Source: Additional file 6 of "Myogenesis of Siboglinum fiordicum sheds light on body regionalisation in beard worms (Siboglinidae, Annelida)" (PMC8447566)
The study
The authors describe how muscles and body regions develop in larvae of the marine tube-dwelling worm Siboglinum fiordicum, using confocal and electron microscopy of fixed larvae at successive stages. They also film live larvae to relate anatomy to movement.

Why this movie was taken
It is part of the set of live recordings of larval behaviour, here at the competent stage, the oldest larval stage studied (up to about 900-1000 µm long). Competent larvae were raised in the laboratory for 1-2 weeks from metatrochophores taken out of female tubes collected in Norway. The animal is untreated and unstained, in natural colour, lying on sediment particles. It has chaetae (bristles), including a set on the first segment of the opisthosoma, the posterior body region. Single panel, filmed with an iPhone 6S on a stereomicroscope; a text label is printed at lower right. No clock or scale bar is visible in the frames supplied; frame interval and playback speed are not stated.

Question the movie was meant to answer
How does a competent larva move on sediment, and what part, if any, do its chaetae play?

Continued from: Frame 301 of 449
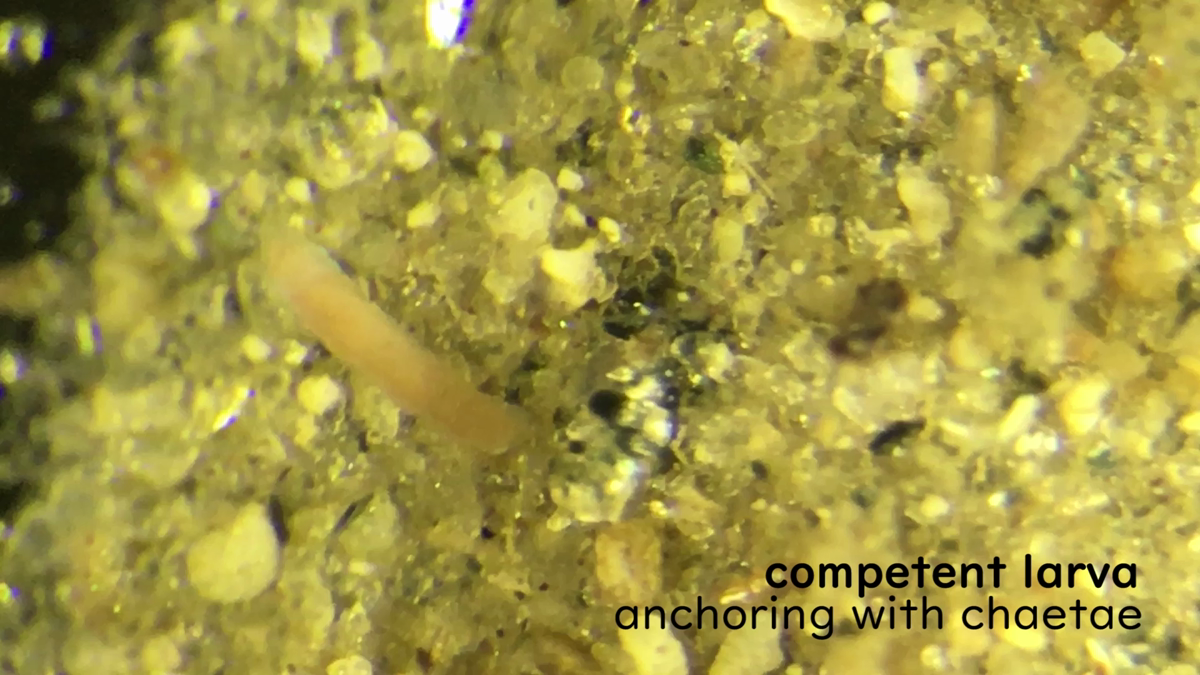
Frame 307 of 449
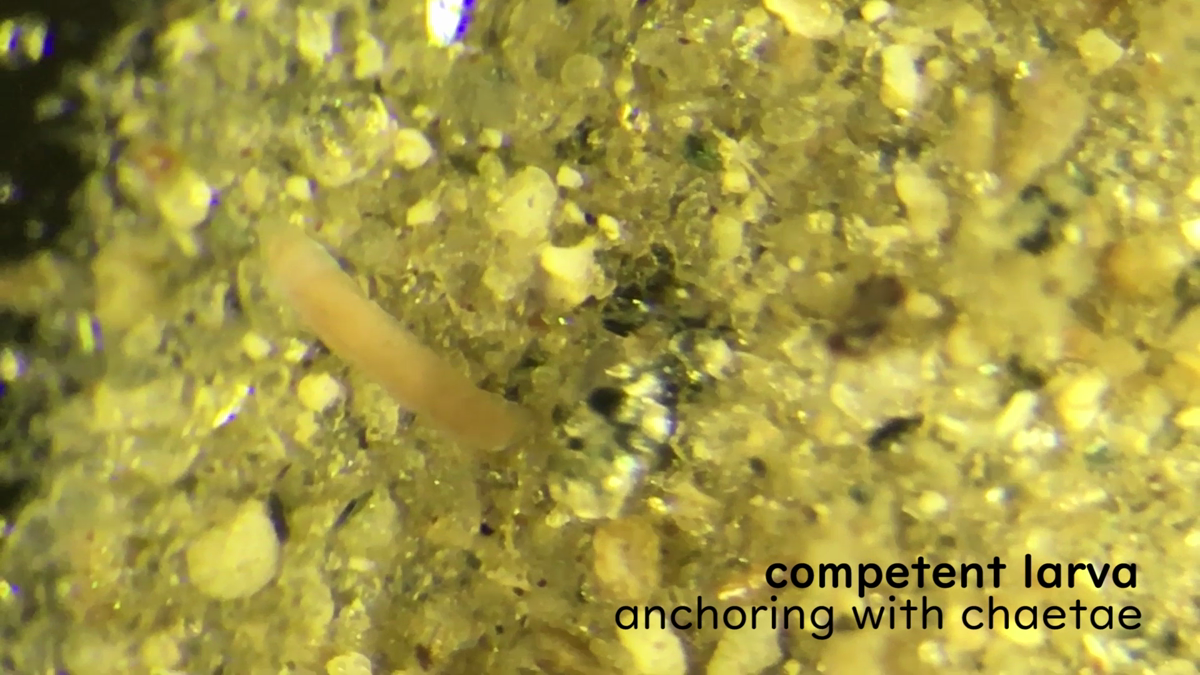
The larva is not fully at rest: its free end is still creeping outward, too slowly to catch in a single step. No bend, shortening or thickening wave passes along the body over these frames, but since frame 297 the pale end has gained roughly a twentieth of a body width relative to the grains beside it. Most of the larger back-and-forth shift is shared with the sediment and belongs to the view.

The slow stretch that followed the last bend therefore seems to continue. Gradual relaxation of longitudinal muscle, elastic recoil or low circular-muscle tone would all give such a creep. The held end remains beside the same grains. Because so gentle a push barely loads it, this interval hardly tests its grip, and it leaves chaetal anchoring, adhesion and wedging equally open.

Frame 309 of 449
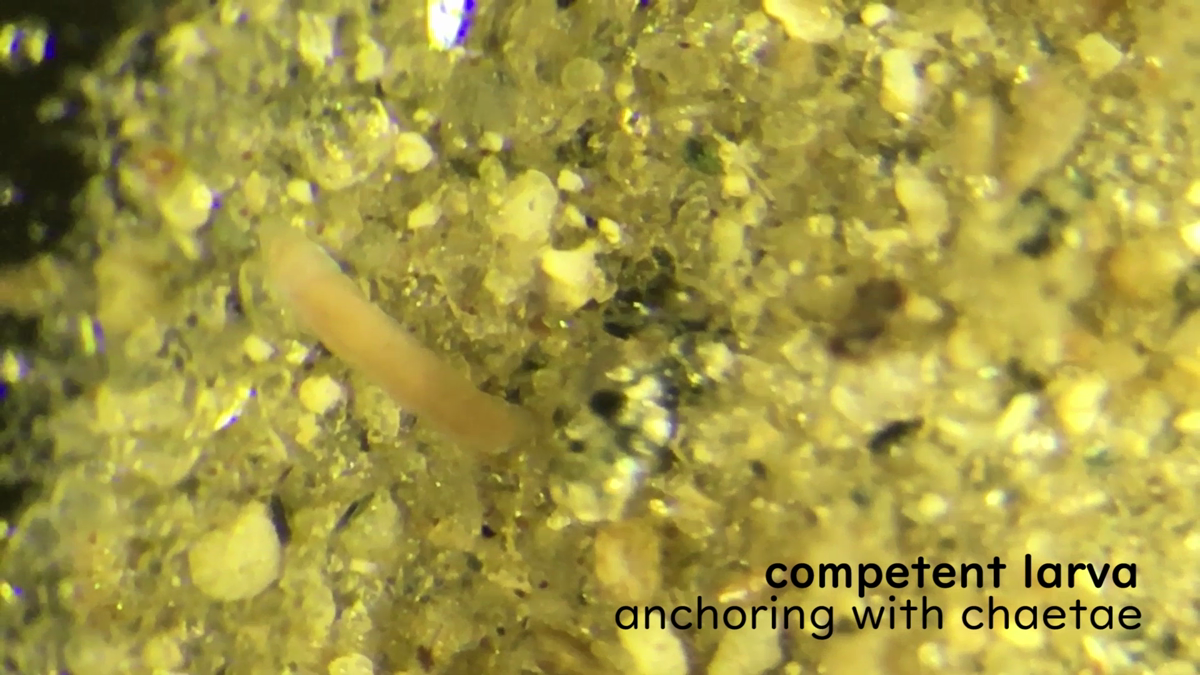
The larva shows no measurable change over these two frame steps: it keeps the same gentle curve, trunk width and tapered pale tip, and its held end stays beside the same grains. The focal plane is shifting, so sediment near the free end sharpens while the grains beyond the held end soften; neither effect comes from crawling or from grains being pushed.

So short an interval excludes a fast contraction but cannot show that the slow outward creep of the preceding frames has stopped. With no strong pull on the held end and no chaetae resolved, the evidence for anchoring still rests on the earlier contractions and sweeps, when that end stayed in place under load.

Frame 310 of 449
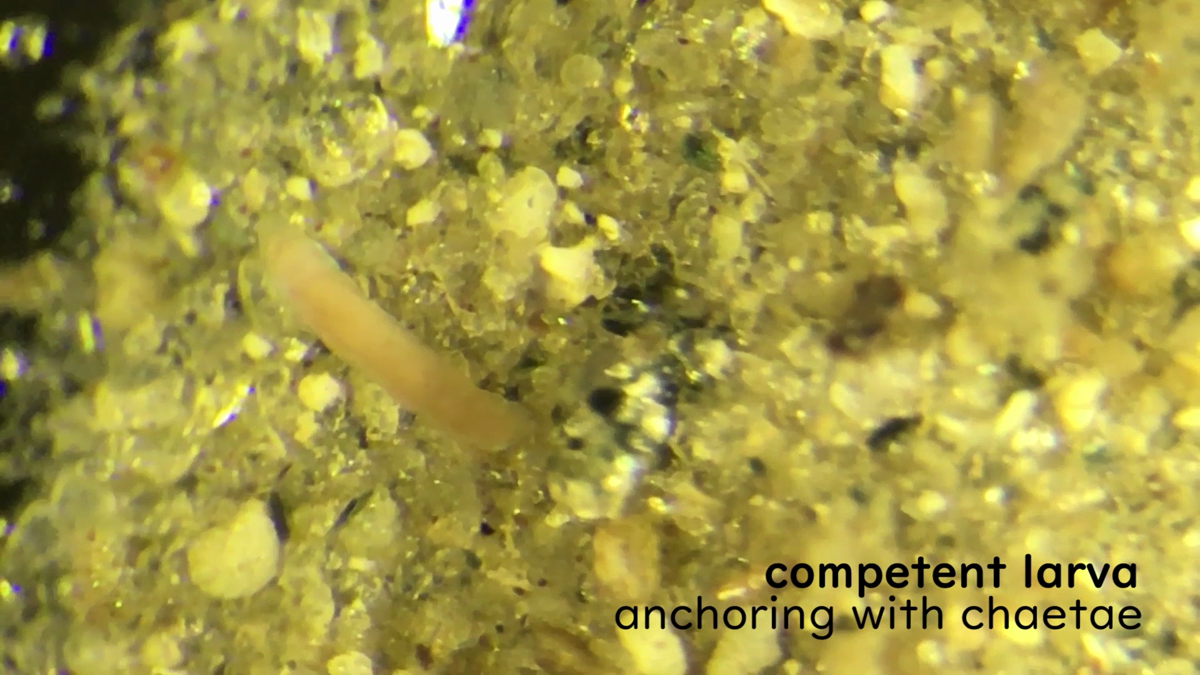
The larva does not visibly change over this single frame step: its gentle curve, trunk width and tapered pale tip are the same, and its held end stays beside the same grains. The larva and the sediment make the same small shift, so this is movement of the view and not crawling.

One frame could reveal only an abrupt twitch or a sudden loss of grip, and neither occurs; a slow stretch like that of the preceding frames would be invisible at this step. The held end is less sharply focused than before, so failing to see chaetae there says little about whether they are engaged. With no strong pull loading that end, the choice between chaetal anchoring, adhesion and wedging is unchanged.

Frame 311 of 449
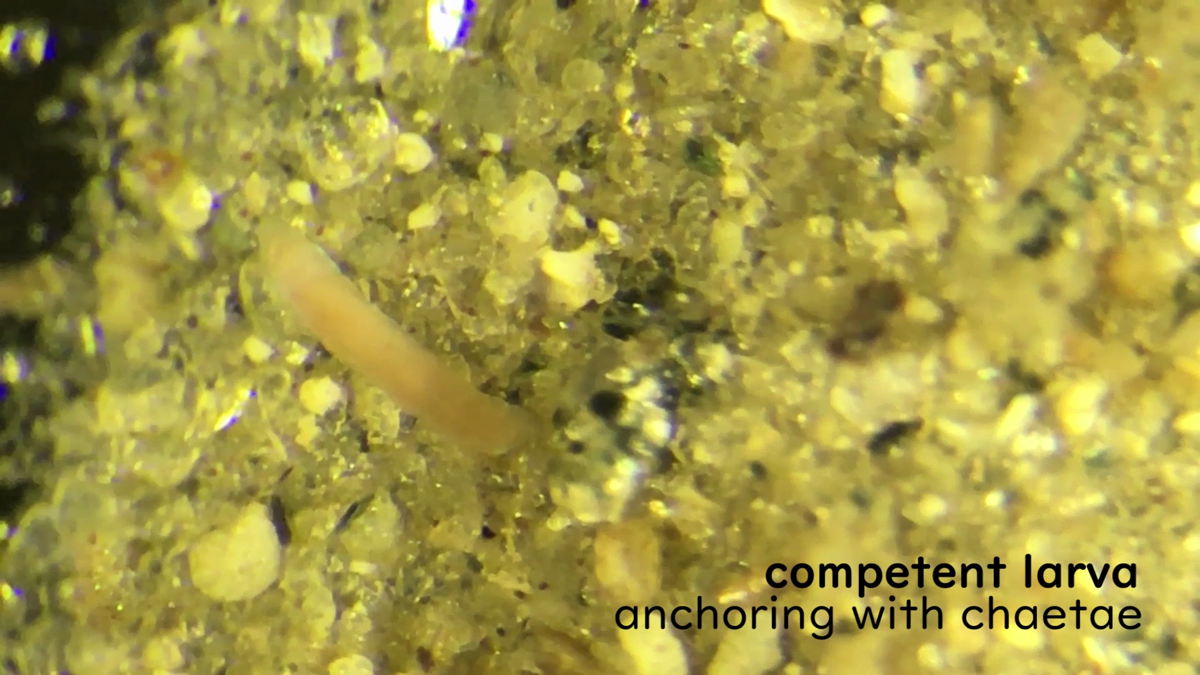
The larva shows no visible change over this single frame step, with the same gentle curve, trunk width and tapered pale tip, and with its held end beside the same grains. Larva and sediment shift together very slightly, so the larva is neither crawling nor pushing sediment.

A single step excludes only an abrupt twitch or release. Over the run of frames since 297 the free end has still edged outward by about a twentieth of a body width, so the body is better read as stretching very slowly than as holding a fixed shape. Relaxing longitudinal muscle, elastic recoil and low circular-muscle tone remain possible causes. The held end carries little load and its chaetae remain unresolved, so the case for anchoring still rests on the earlier pulls and sweeps, and chaetae, adhesion and wedging remain possible.

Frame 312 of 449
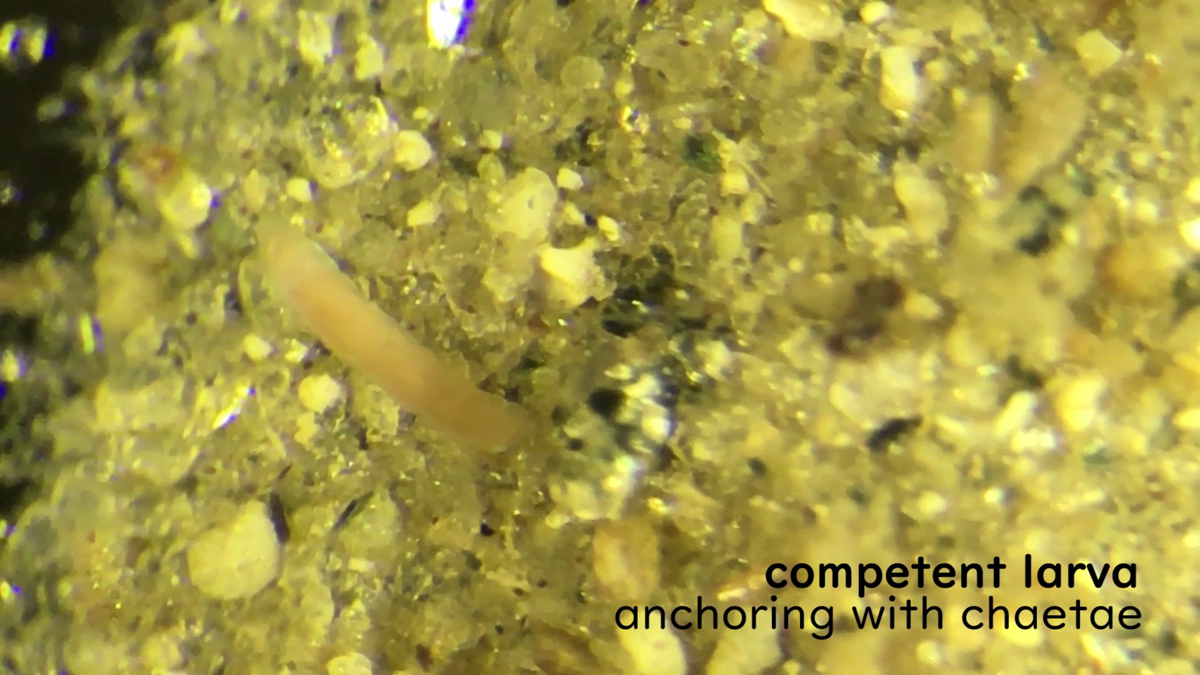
The larva shows no visible change over this single frame step: it keeps its gentle curve, trunk width and tapered pale tip, and its held end stays beside the same dark and pale grains. Those grains keep their arrangement, with only a shared shift and slight change of focus, so the larva is neither crawling nor pushing grains through its grip.

One step excludes only an abrupt twitch or release, and cannot show whether the very slow stretch of the preceding frames is still under way. No strong pull loads the held end and no chaetae are resolved there, so the evidence for anchoring still comes from the earlier contractions and sweeps, and chaetae, adhesion and wedging all remain possible.

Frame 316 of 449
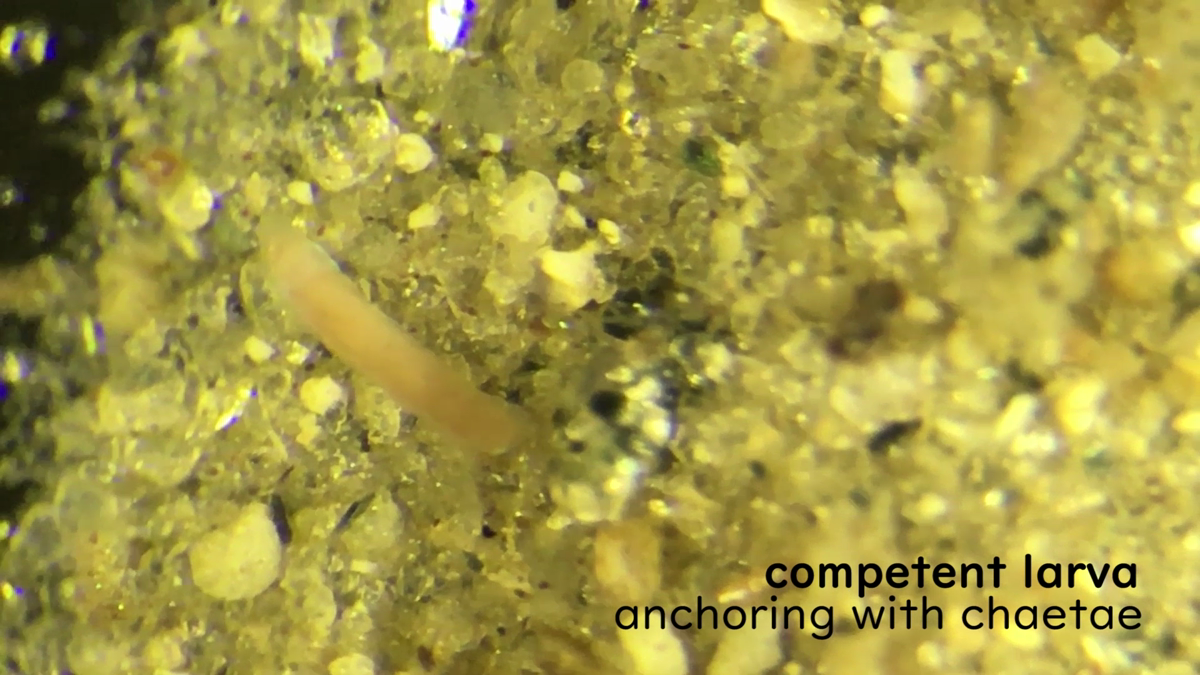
The larva is still stretching almost imperceptibly: over these four frame steps its curve and trunk width hold, but the free end has now moved outward by roughly a twelfth of a body width since frame 297. The larger back-and-forth shift is shared by the larva and the sediment, so it comes from the view, and the larva neither crawls nor drags grains.

There is no new contraction or sweep, and the slow, smooth creep fits longitudinal muscle gradually giving way with elastic recoil or gentle circular-muscle tone behind it. It does not show which of these acts. The held end shows no slip, but so weak a push barely loads it and no chaetae are resolved, so the interval still cannot separate chaetal anchoring from adhesion or wedging.

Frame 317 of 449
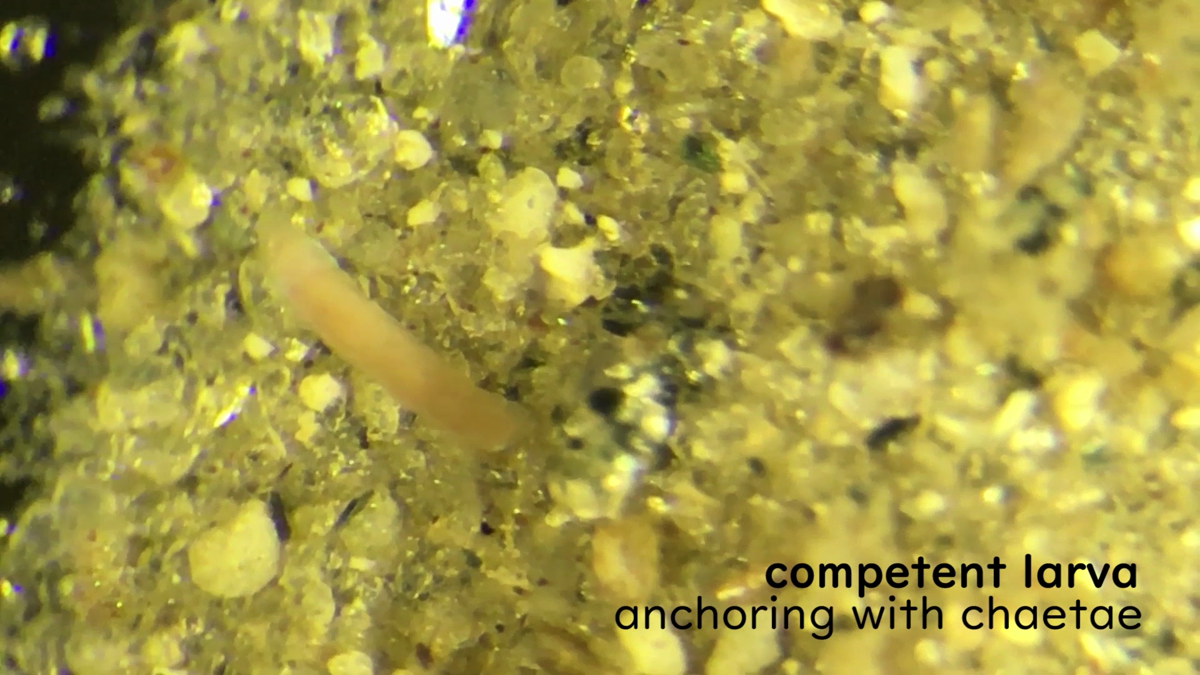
The larva shows no visible change over this single frame step: its gentle curve, trunk width and tapered pale tip are the same, and its held end keeps its place beside the same grains. Larva and sediment make the same small shift, and the grains beyond the held end keep their spacing, so this is view drift, with no crawling and no pushing or dragging of sediment.

One step excludes only an abrupt twitch or loss of grip; the slow outward creep seen over the preceding frames is too gradual to register here. With no strong pull on the held end and no chaetae resolved, chaetal anchoring, adhesion and wedging remain equally open; the evidence for a real hold is still the earlier contractions and sweeps.

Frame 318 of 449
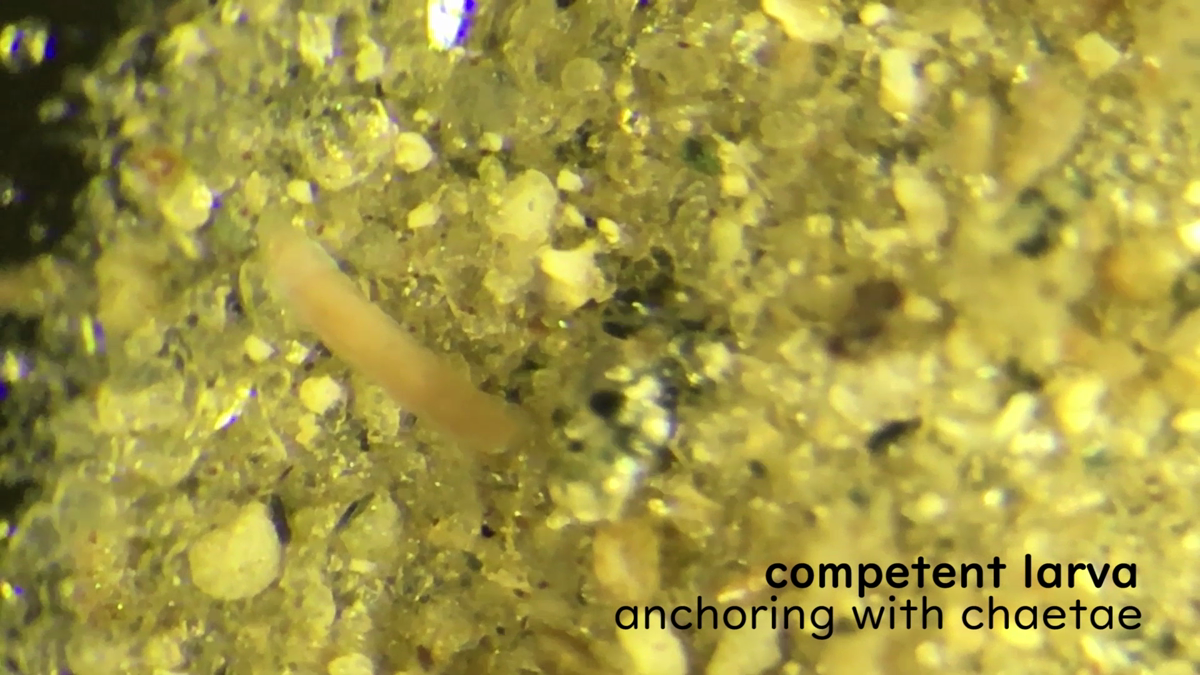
The larva shows no visible change over this single frame step, but the steps since frame 297 together add up to a slow stretch: the free end has advanced by about a tenth of a body width relative to the grains, with the held end still beside the same ones. The sediment beyond that end keeps its arrangement, with only slight softening of detail from refocusing, so the larva is neither crawling nor pushing or dragging grains.

This interval therefore belongs to the gradual extension that followed the last bend, and is not a true rest. Relaxing longitudinal muscle, elastic recoil and low circular-muscle tone would all look like this. The push is too gentle to test the grip and no chaetae are resolved, so the evidence for a real hold still comes from the earlier contractions and sweeps, and chaetal anchoring, adhesion and wedging remain possible.

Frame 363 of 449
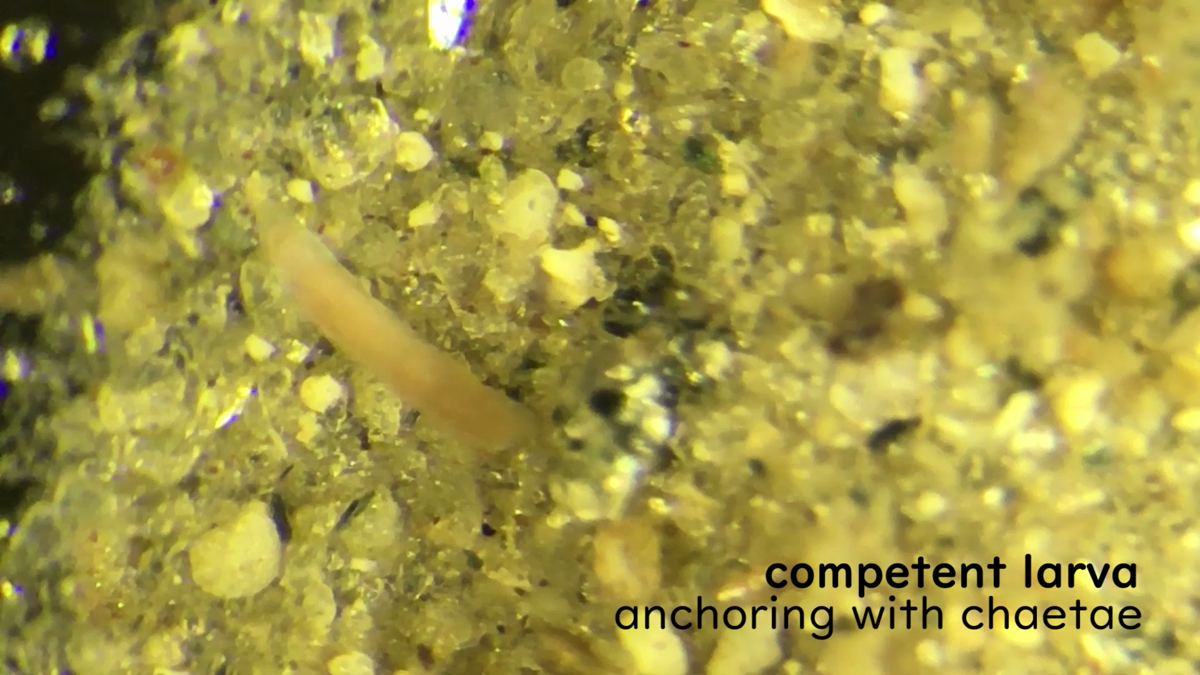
The larva completes its slow extension and then comes nearly to rest, with no new contraction. The pale tip gains a further seventh or so of a body width over the grains beyond it, mostly before about frame 345, and then almost stops. The shallow curve near the held end opens out slightly, so the rear part comes more into line with the trunk. The outer half of the body slims by a few percent while the rear of the trunk does not, so the lengthening is concentrated toward the free end. Gentle circular-muscle tone there, relaxing longitudinal muscle and elastic recoil could all contribute; a strong squeeze along the whole trunk is unlikely.

The held end shifts by only a small fraction of a body width toward the dark grains as its angle changes, while those grains stay put. This fits a hold with some give, as bristles lodged among loose particles might provide, but a slight roll or lift of the end could look similar. The chaetae remain unresolved, so adhesion and wedging are not excluded, and the larva has still not crawled away from its grip.

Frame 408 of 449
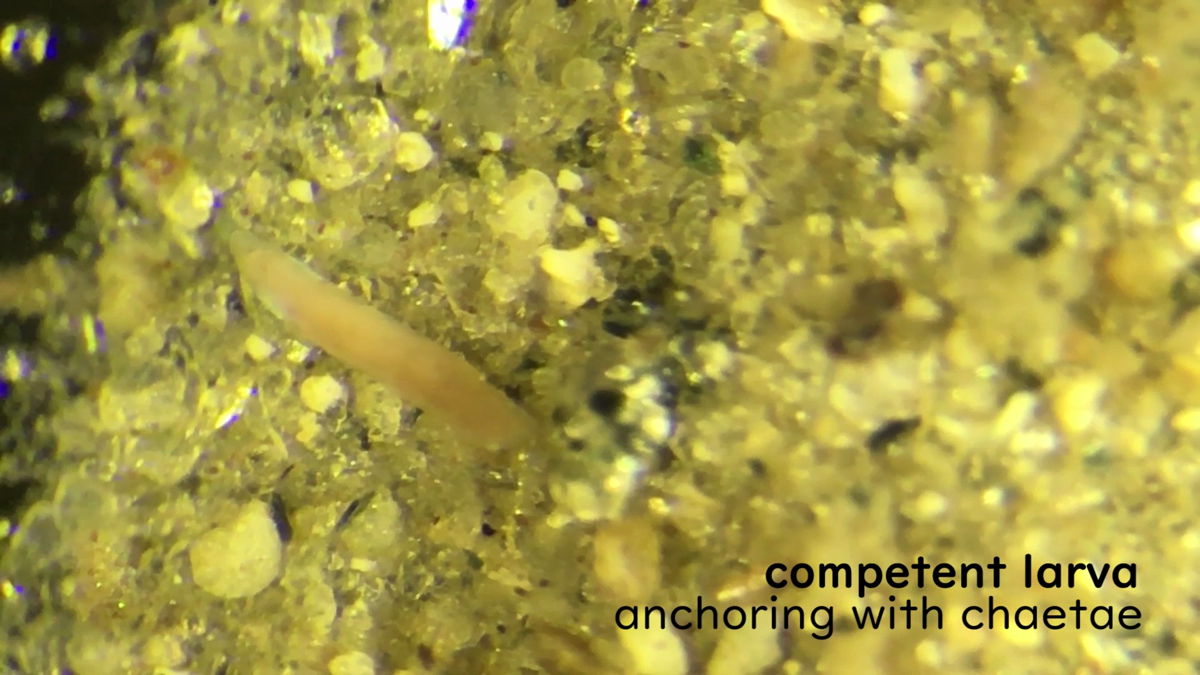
The larva resumes active movement, swinging its free end back toward the side of the rounded pale grain while staying fully extended. Longitudinal muscle along the flank facing that grain is probably shortening as the opposite flank yields. The trunk keeps its thickness and nearly its full length, loses most of its remaining curve, and turns almost as one piece. Little happens at first; most of the swing comes in the second half of the interval, as expected when a muscle bend follows a resting phase.

The held end stays beside the same dark grains and only changes angle, so the turning is concentrated near the grip. This again favours a flexible pivot, which rear chaetae could provide, but they remain unresolved and adhesion or wedging is not excluded.

The front becomes sharper and shows a translucent margin outside the opaque core, supporting a clear outer tissue layer around probable yolk. Refocusing or a slight roll may also have revealed it. The larva redirects its reach without crawling forward.

